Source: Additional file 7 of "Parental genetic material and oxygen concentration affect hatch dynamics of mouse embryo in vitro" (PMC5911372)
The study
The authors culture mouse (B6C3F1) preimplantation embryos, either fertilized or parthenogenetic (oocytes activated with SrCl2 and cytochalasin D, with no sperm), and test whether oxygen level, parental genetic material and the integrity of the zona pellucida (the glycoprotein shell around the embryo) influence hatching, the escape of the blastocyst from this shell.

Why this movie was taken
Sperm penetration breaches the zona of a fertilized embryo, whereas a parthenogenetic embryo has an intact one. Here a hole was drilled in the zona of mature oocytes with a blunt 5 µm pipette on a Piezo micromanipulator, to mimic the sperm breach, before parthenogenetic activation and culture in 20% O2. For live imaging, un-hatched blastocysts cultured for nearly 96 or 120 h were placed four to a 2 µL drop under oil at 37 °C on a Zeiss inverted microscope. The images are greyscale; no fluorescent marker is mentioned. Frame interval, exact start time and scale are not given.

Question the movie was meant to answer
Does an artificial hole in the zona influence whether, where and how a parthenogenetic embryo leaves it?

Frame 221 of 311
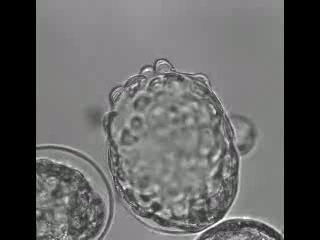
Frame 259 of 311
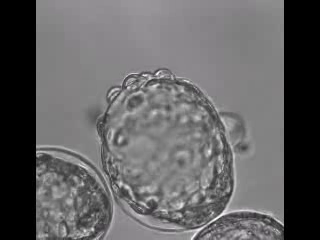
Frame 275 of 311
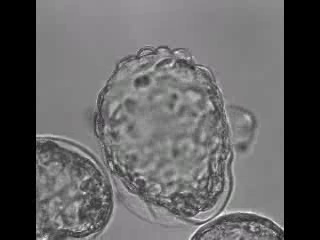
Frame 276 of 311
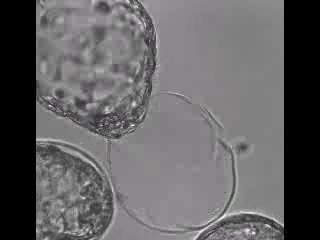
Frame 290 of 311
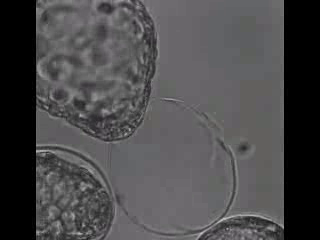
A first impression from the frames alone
The rear peels off a slack, creased shell before the final ejection, so shell recoil alone may not drive exit. An empty crescent opens behind the embryo by 221-225, before the deflation at 227-228, while the front advances. By 275 the shell behind it is creased with two gaps, yet the body leaves within one frame step. A pressurised embryo pushing by expansion alone should stay pressed to the rear wall, and a creased wall carries little tension there. Trophectoderm contraction, spreading beyond the rim, grip on the dish, or squeezing by the rim on the tapered rear are candidates (inference). This weakens the notes' suggestion that stored tension in the stretched shell ejected it, except locally at the rim.

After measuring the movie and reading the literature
Hatching embryo peels off its shell before exit
While its front half swells out through a wide tear, this mouse embryo's back end lifts off the shell, which folds briefly and springs back to about its old size after the embryo has gone, so overall shrinkage of the stretched shell is unlikely to be what pushes the embryo out.

A mouse blastocyst must leave a stretched glycoprotein shell. In this drilled parthenogenote it comes out through a wide new tear, and the first reader asked whether the slack shell behind it rules out elastic recoil as the motor. What cannot be tested here comes first: pressure, contractility and rim force were not measured, and the ejection falls between two exposures of unknown spacing.

The observation holds. Until about frame 210 the rear is pressed against the shell. From 213-216 a gap opens at the lower left and is a crescent by 219-227, before the deflation at 227->228. Between 216 and 227 the front beads move 12 px, the rear-left 10 px, the inner cell mass end only 3 px. The peel is one-sided.

The shell then behaves as an unloaded bag. Its bottom wall rises from y about 232 to 226 by frame 275, a crease appears, and after exit it springs out to 231-234, while debris stays put. Radius was 66.0 px just before rupture; empty, it is 66.7-68.3 px by a rough outer-edge fit and 62.7-65.1 px by the dark line, which lies inside that edge. Recoil is therefore 0-5%, with a slow fall of about 2 px after release that a little stored stretch could explain. In MOESM3 the values are 73.3-75.2 before and 73.9-74.8 after, from partial arcs. In 2 of 2 shells, large global squeezing is not seen. Local rim squeezing remains open.

The reader's further step is weaker. A pressurised embryo need not stay on the rear wall once its front is free: fluid and epithelium can shift outside, and a tense epithelium rounds up, drawing the tapered rear after it (inference). No sampled whole-embryo contraction precedes exit; the front advances from y=80 to 53, and at 273->275 front and rear-left move together, though some matches are weak. The one visible contraction pulled the front back.

The gap is present in 3 of 3 hatching embryos viewed: here, in undrilled MOESM3, with a crease at 110, and in fertilized MOESM2, partly through shrinkage. It needs no drilled hole. Only here was its timing before deflation measured.

The source paper reports the sudden exit and credits expansion; passages and Fig. 4 give no rear detachment. PMC5572699 shows that AmotL2 loss or blebbistatin leaves blastocysts half-hatched, so a need for trophectoderm tension is known. What is left is a small detail: the wall is carried inward and rebounds, perhaps resisting exit. That is a lead, not a result.

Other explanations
1. Global elastic recoil squeezes the embryo out. For: the shell had been stretched; slow 1.6-2.4 px fall after release. Against: wall off much of the rear, creased; radius change 0-5% in the main movie and none seen in MOESM3. About 6% as main drive.
2. Local rim squeeze on the tapered rear in the last step. For: tapered rear, exit within one interval. Against: nothing decisive; not resolved. About 22% as main drive of that step; compatible with the best explanation.
3. Active trophectoderm contraction just before exit. For: PMC5572699, hatching stalls with blebbistatin or AmotL2 loss. Against: no sampled whole-body shrinkage 231-273; the visible contraction (227->228) pulled the front back. About 12%.
4. Crawling or grip on the dish. For: not excluded in 2D. Against: no spreading or lamella seen. About 3%.
5. Rear wall drawn inward by suction or cell attachment, resisting exit until released. For: wall rises about 6 px and rebounds about 8 px; crease ends near the rear cells. Against: whole-shell shift, tilt and neighbour contact not excluded (right neighbour moves about 2-3 px at 270-275). About 30% as an added, non-exclusive contribution.
6. Artefact (drift, focus, compression). Against: debris steady, adjacent exposures agree, repeats in MOESM3. About 2%.

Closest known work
PMC5572699 (opened by passages): AmotL2 loss leaves mouse embryos trapped half-hatched (20% against 90% hatched), mimicked by blebbistatin; states that expansion and contraction cycles drive the blastocyst out. Same: trophectoderm tension is needed. Differs: nothing on rear peeling, shell folding or recoil in the passages read. It largely performs the drug test proposed, though not timed after opening. LEFT AS NEW: only the one-sided rear peel with transient wall folding and rebound.
PMC5383253 (opened by passages): time-lapse of 8-shaped hatching and outside collapse; about ICM form, not shell tension.
PMC7015891 (opened, keyword passages only): hatching site relative to the ICM; no mechanics found.
PMC3606362 and PMC4412630 (abstracts only): laser openings and hatching rate; use of empty zonae.

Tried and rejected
Stage drift (debris steady), duplicate or spliced frames (273/275/276 genuine exposures), bottom-arc curvature (arc too short), embryo area by texture (merged with neighbours), whole-body contraction just before exit (front advances instead), large shell shrinkage (0-5% at most in main, none seen in MOESM3). Nine literature searches found no report of the rear gap or transient folding; the index covers open papers' titles and abstracts only.

